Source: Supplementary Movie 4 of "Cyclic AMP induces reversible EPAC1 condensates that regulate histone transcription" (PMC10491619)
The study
The authors study EPAC1, a protein that binds the second messenger cyclic AMP (cAMP) and activates Rap proteins. They ask how it behaves in the nucleus of cultured human cells when cAMP is raised, using live confocal imaging of fluorescently tagged EPAC1.

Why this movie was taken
It is one of several tests of the physical nature of EPAC1 assemblies. Live HEK293 cells express EPAC1 tagged with YFP (green; brighter means more EPAC1-YFP). Cells were pre-treated with forskolin (FSK, 20 µM) and IBMX (400 µM), which together raise cAMP. Then 5% 1,6-hexanediol, an alcohol that interferes with weak hydrophobic interactions, was added on top of FSK-IBMX. Single panel, one colour; the printed label lists the treatments present, and "1,6 Hexaenadiol" in it means 1,6-hexanediol. There are 6 frames; the frame interval is not given, and the frames supplied show no clock or scale bar.

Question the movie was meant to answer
Does 1,6-hexanediol change the distribution of EPAC1-YFP in cells with raised cAMP, and if so, where in the cell?

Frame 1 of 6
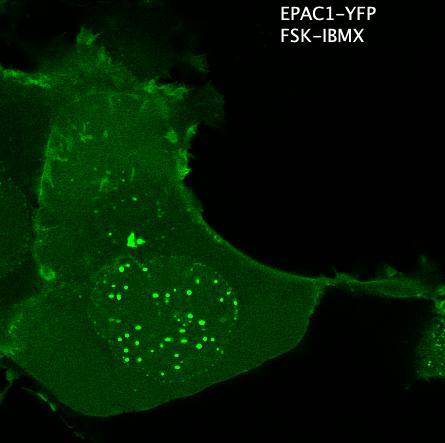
EPAC1 is a cAMP sensor that switches on the small GTPase Rap. At rest its regulatory half folds over the catalytic half; cAMP binding opens it, so it can load Rap with GTP and, through its DEP domain, dock at the plasma membrane. Here forskolin drives adenylyl cyclase while IBMX blocks the phosphodiesterases that degrade cAMP, so EPAC1 should be largely in its open form.

In this HEK293 cell EPAC1-YFP occupies several pools at once. It is diffuse through the cytoplasm, enriched along the cell edge and in ruffle-like folds, as expected for membrane-docked EPAC1, and it dots the nuclear rim, where other work places EPAC1 at nuclear pores with RanBP2 (PMC4372255). Inside the nucleus it is concentrated in about 50 compact, mostly round puncta, over a nucleoplasm only about 15% brighter than the nearby cytoplasm. A neighbouring cell with less nuclear EPAC1 shows no puncta, which would fit a concentration threshold for assembly. A bright, irregular clump lies just outside the nucleus, perhaps an aggregate or a vesicle cluster. This movie has no frame before stimulation, but in the study's companion movies nuclei have almost no puncta until FSK-IBMX is added, whereas a similar bright clump is already present.

Hexanediol will now probe what holds the puncta together. Condensates relying on weak hydrophobic contacts often dissolve in it, whereas solid aggregates or membrane-enclosed bodies usually resist. The cytoplasmic clump and membrane pool serve as internal comparisons, although 5% hexanediol can also disturb membranes and nuclear pores.

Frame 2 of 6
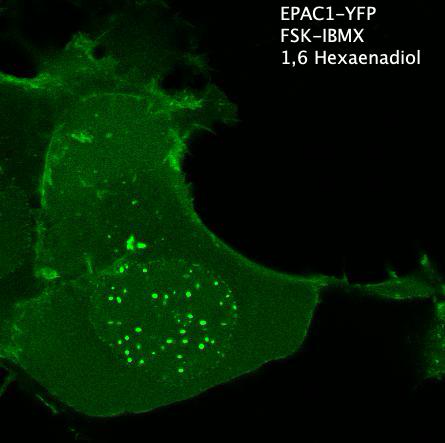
The nuclear EPAC1 assemblies have outlasted the first exposure to hexanediol. Most puncta are still compact and bright and keep the same arrangement relative to one another, so they seem held in place within the nucleus rather than drifting freely. A few smaller ones have dimmed or disappeared, but a slight focus shift could do that, and the nucleoplasm has not clearly brightened as it would if much EPAC1 had been released. With no clock, this frame may precede full entry of the alcohol, so it does not yet argue for a solid state.

The dotted nuclear rim and the perinuclear clump also remain. At the cell edge, EPAC1-YFP still marks the membrane while the ruffles and fine protrusions have changed shape, probably through ordinary actin-driven remodelling.

A membrane-like line now runs from the side notch toward the top of the nucleus. It may be a fold or a boundary between overlapping cells, so the clump I assigned to this cell could belong to a neighbour.

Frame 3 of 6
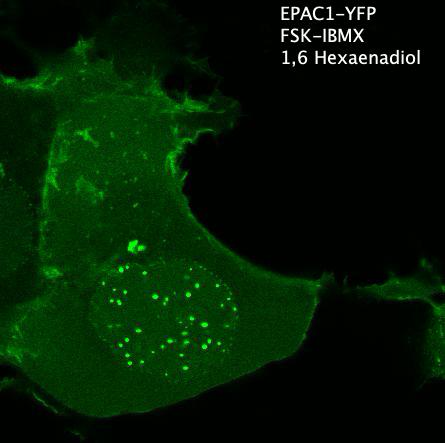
The nuclear EPAC1 assemblies still hold. The puncta remain round and bright in the same constellation, and the nucleoplasm between them has not brightened, so there is no sign of bulk release. Their share of the nuclear EPAC1 has slipped only a little, from roughly 12% before hexanediol to 10%. Since several small puncta near the upper nuclear edge are clearer than in frame 2, focus drift is at work, but a slow early loss cannot be excluded. The dotted nuclear rim also persists.

The plasma membrane is the active part of the cell. EPAC1-YFP marks folds that have reshaped along the concave edge, membrane-like patches over the cell body have changed form or appeared, and the first thin, straight spikes stand out at the upper margin. This probably reflects continuing actin-driven ruffling, although hexanediol itself may perturb the membrane. Along the smooth part of the concave edge the bright EPAC1 band is already weaker relative to the cytoplasm beside it. EPAC1 may be leaving the membrane there, or the margin may be thinning or sloping out of the optical section.

The perinuclear clump has become more compact, its two parts now closer together, or rotated. The line beside the nucleus has largely faded, which favours a transient fold or focus change over a fixed cell boundary, without settling whose clump it is.

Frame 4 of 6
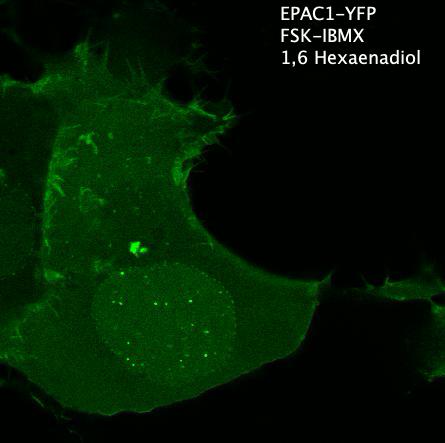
The nuclear EPAC1 assemblies are now dissolving. Most puncta have vanished or fallen below detection, and the survivors have shrunk to pinpoints, most of them where the brightest puncta stood. They therefore seem to lose EPAC1 in place rather than fuse or move away. The puncta's share of nuclear EPAC1 falls from about 10% to 2%, while the nucleoplasm rises from about 1.2 to 1.3 times the cytoplasm and becomes more even. The nucleus as a whole, puncta included, keeps the same brightness relative to the cytoplasm, so release from the puncta is enough to explain the change and no net import is needed. Focus drift is a poor explanation, because part of the dotted nuclear rim and the perinuclear clump remain sharp. Bright dots in a cell fragment at the edge of view have also gone, though that cell changed shape.

The loss is selective: the clump stays bright. Nuclear puncta thus probably depend on weak hydrophobic contacts, as in many liquid-like condensates, whereas the clump is held together differently. Their survival through frame 3 now looks like a delay in the alcohol's arrival or action, not resistance.

The cell surface changes in the same step. Broad, sheet-like folds give way to thin spikes, either filopodia or retraction fibres left by withdrawing sheets. EPAC1 still marks these membranes, but the cell body under the ruffles dims and the band along the smooth concave edge weakens further, so this pool is not untouched. Rounded EPAC1-poor zones are also beginning to show in the cytoplasm.

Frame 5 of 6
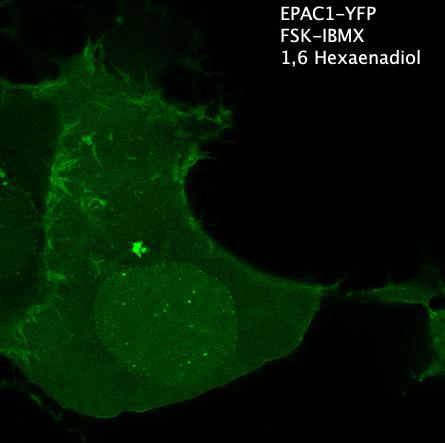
The nuclear EPAC1 assemblies have nearly finished dissolving. Most of the loss came between frames 3 and 4, and only a slower tail remains: about a dozen pinpoints persist, several at the same sites but generally fainter, holding roughly 1% of the nuclear EPAC1. They may be remnants of the largest puncta or a more resistant core. The nucleoplasm is now smooth and about a third brighter than the nearby cytoplasm, close to its frame 4 level, which fits EPAC1 already released into the dilute pool. The whole nucleus has not gained EPAC1 relative to the cytoplasm, so leaky pores have caused no visible net import, although exchange in both directions would not show.

The dotted nuclear rim is less distinct, perhaps because hexanediol is weakening EPAC1's attachment at pores, or simply because the nucleoplasm beside it has brightened.

The perinuclear clump is little changed and stays intensely bright. A neighbour's nucleus also keeps its brightness, so the continuing puncta loss is not general bleaching. EPAC1 still marks the spiky membrane, but its band along the smooth concave edge has almost merged with the cytoplasm, and the cell body under the ruffles keeps dimming. EPAC1 is leaving these membranes, or the region is thinning. Rounded EPAC1-poor zones have become distinct in the cytoplasm beside and below the nucleus. They may be swelling vacuoles or gathered organelles that exclude EPAC1, a sign that the alcohol is stressing more than the puncta.

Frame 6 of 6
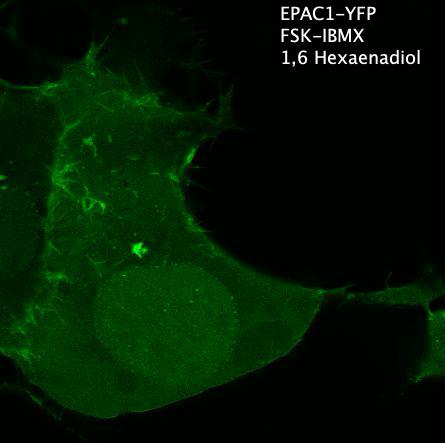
The EPAC1 assemblies in this nucleus are now almost completely dissolved. Most of the pinpoints left in frame 5, including those in the lower nucleus, have faded, leaving only a few very faint ones in a smooth nucleoplasm. This weakens my idea of a resistant core: the last puncta were probably just slower to lose EPAC1. The nucleoplasm is more than a third brighter than the nearby cytoplasm, so EPAC1 remains in the nucleus in dispersed form. Its rim is still faintly dotted along the upper edge and the side facing the cell's tapered end, so some EPAC1 probably stays at the pores.

EPAC1 still marks the plasma membrane, where folds on the concave edge have gathered into short bright segments and loop-like folds over the cell body are sharper. The smooth part of that edge no longer stands out from the cytoplasm, so membrane EPAC1 is retained unevenly, or this margin has flattened. The perinuclear clump persists. The EPAC1-poor zone in the tapered end is now sharply outlined by a thin EPAC1-marked line, which suggests a membrane-bounded compartment.

Hexanediol therefore most completely disperses the nuclear puncta, consistent with liquid-like condensates held by weak hydrophobic contacts. Because the rest of the cell is also altered, and no washout or vehicle control is shown, this supports that state without proving it.

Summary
EPAC1 binds cAMP, opens and activates Rap, docking at the plasma membrane when open. With cAMP raised by forskolin and IBMX, EPAC1-YFP in this HEK293 cell occupies the cytoplasm, plasma membrane, a dotted nuclear rim, a perinuclear clump and about 50 round nuclear puncta (frame 1). The frame interval is unknown, so only the order of events can be given.

After hexanediol is added, the nuclear puncta first persist in a nearly fixed arrangement (frames 2 and 3). Between frames 3 and 4 most disappear and the survivors shrink in place, and the puncta's share of nuclear EPAC1 falls from about 10% to 2%. By frame 5 about a dozen pinpoints remain, and by frame 6 almost none. The nucleoplasm rises from about 1.15 to 1.37 times the nearby cytoplasm, while the nucleus as a whole, puncta included, stays near 1.3 times. Release from the puncta therefore accounts for the brightening without net import. The delay probably reflects the alcohol's arrival or gradual action.

The clump persists. The membrane pool persists only in part: sheet-like folds give way to spikes, the smooth concave edge loses its bright band, the cell body under the ruffles dims by a quarter to two fifths, and rounded EPAC1-poor zones appear in the cytoplasm. A neighbour's nucleus dims by only about 12%, so general bleaching does not explain the loss of puncta.

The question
Yes: in this cell, after hexanediol is added, EPAC1-YFP redistributes most completely inside the nucleus, from puncta to a diffuse pool. Frames 1 to 3 show puncta, frame 4 the main loss, and frames 5 and 6 its near completion. The cytoplasmic clump remains. The plasma membrane pool is reshaped and weakens in places, either because EPAC1 detaches or because the cell thins there, and the nuclear rim becomes less distinct.

The movie answers where the change occurs clearly, but its cause only partly. It shows one full nucleus with puncta, with no vehicle control or washout. Sensitivity to hexanediol supports liquid-like condensates held by weak hydrophobic contacts. The study's companion movies agree: puncta disperse when FSK-IBMX is rinsed away, fuse, and recover signal after bleaching. Hexanediol alone does not prove that state, because at 5% it also opens nuclear pores and alters the cytoskeleton in yeast (PMC10376917), suppresses kinase activity in cell lysate (PMC7948595) and lowers viability in mouse stem cells (PMC8369800).

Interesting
First, the puncta move relative to one another by only about 1% of the nuclear width between early frames, and shrink in place without visible fusion. They may be confined by chromatin or another nuclear structure. I am moderately confident of confinement, but not of the anchor. Companion recordings without hexanediol do show fusions, and 5% hexanediol itself freezes chromatin in human cells (PMC7898662), so the stillness after it is added may be partly imposed. Tracking at known intervals with labelled chromatin, before and after the alcohol, would test this.

Second, a dimmer neighbouring nucleus shows no puncta under the same treatment. Its EPAC1 level is below that of the nucleoplasm around the puncta in the main cell, as expected if assembly needs a threshold concentration. My confidence is low, with one neighbour that is cut by the edge of view. Plotting puncta against EPAC1 level across many cells would test it.

Third, hexanediol visibly changes the rest of the cell while the clump resists. The spikes could be filopodia or retraction fibres, caused by Rap-dependent actin remodelling or by the alcohol directly, and the EPAC1-poor zones could be swollen vacuoles; my confidence in any of these is low. A membrane marker, actin imaging and hexanediol without FSK-IBMX would help. The clump may be an aggregate or vesicle cluster. A similar one precedes stimulation in a companion movie, so cAMP need not build it, and FRAP with organelle markers could identify it.

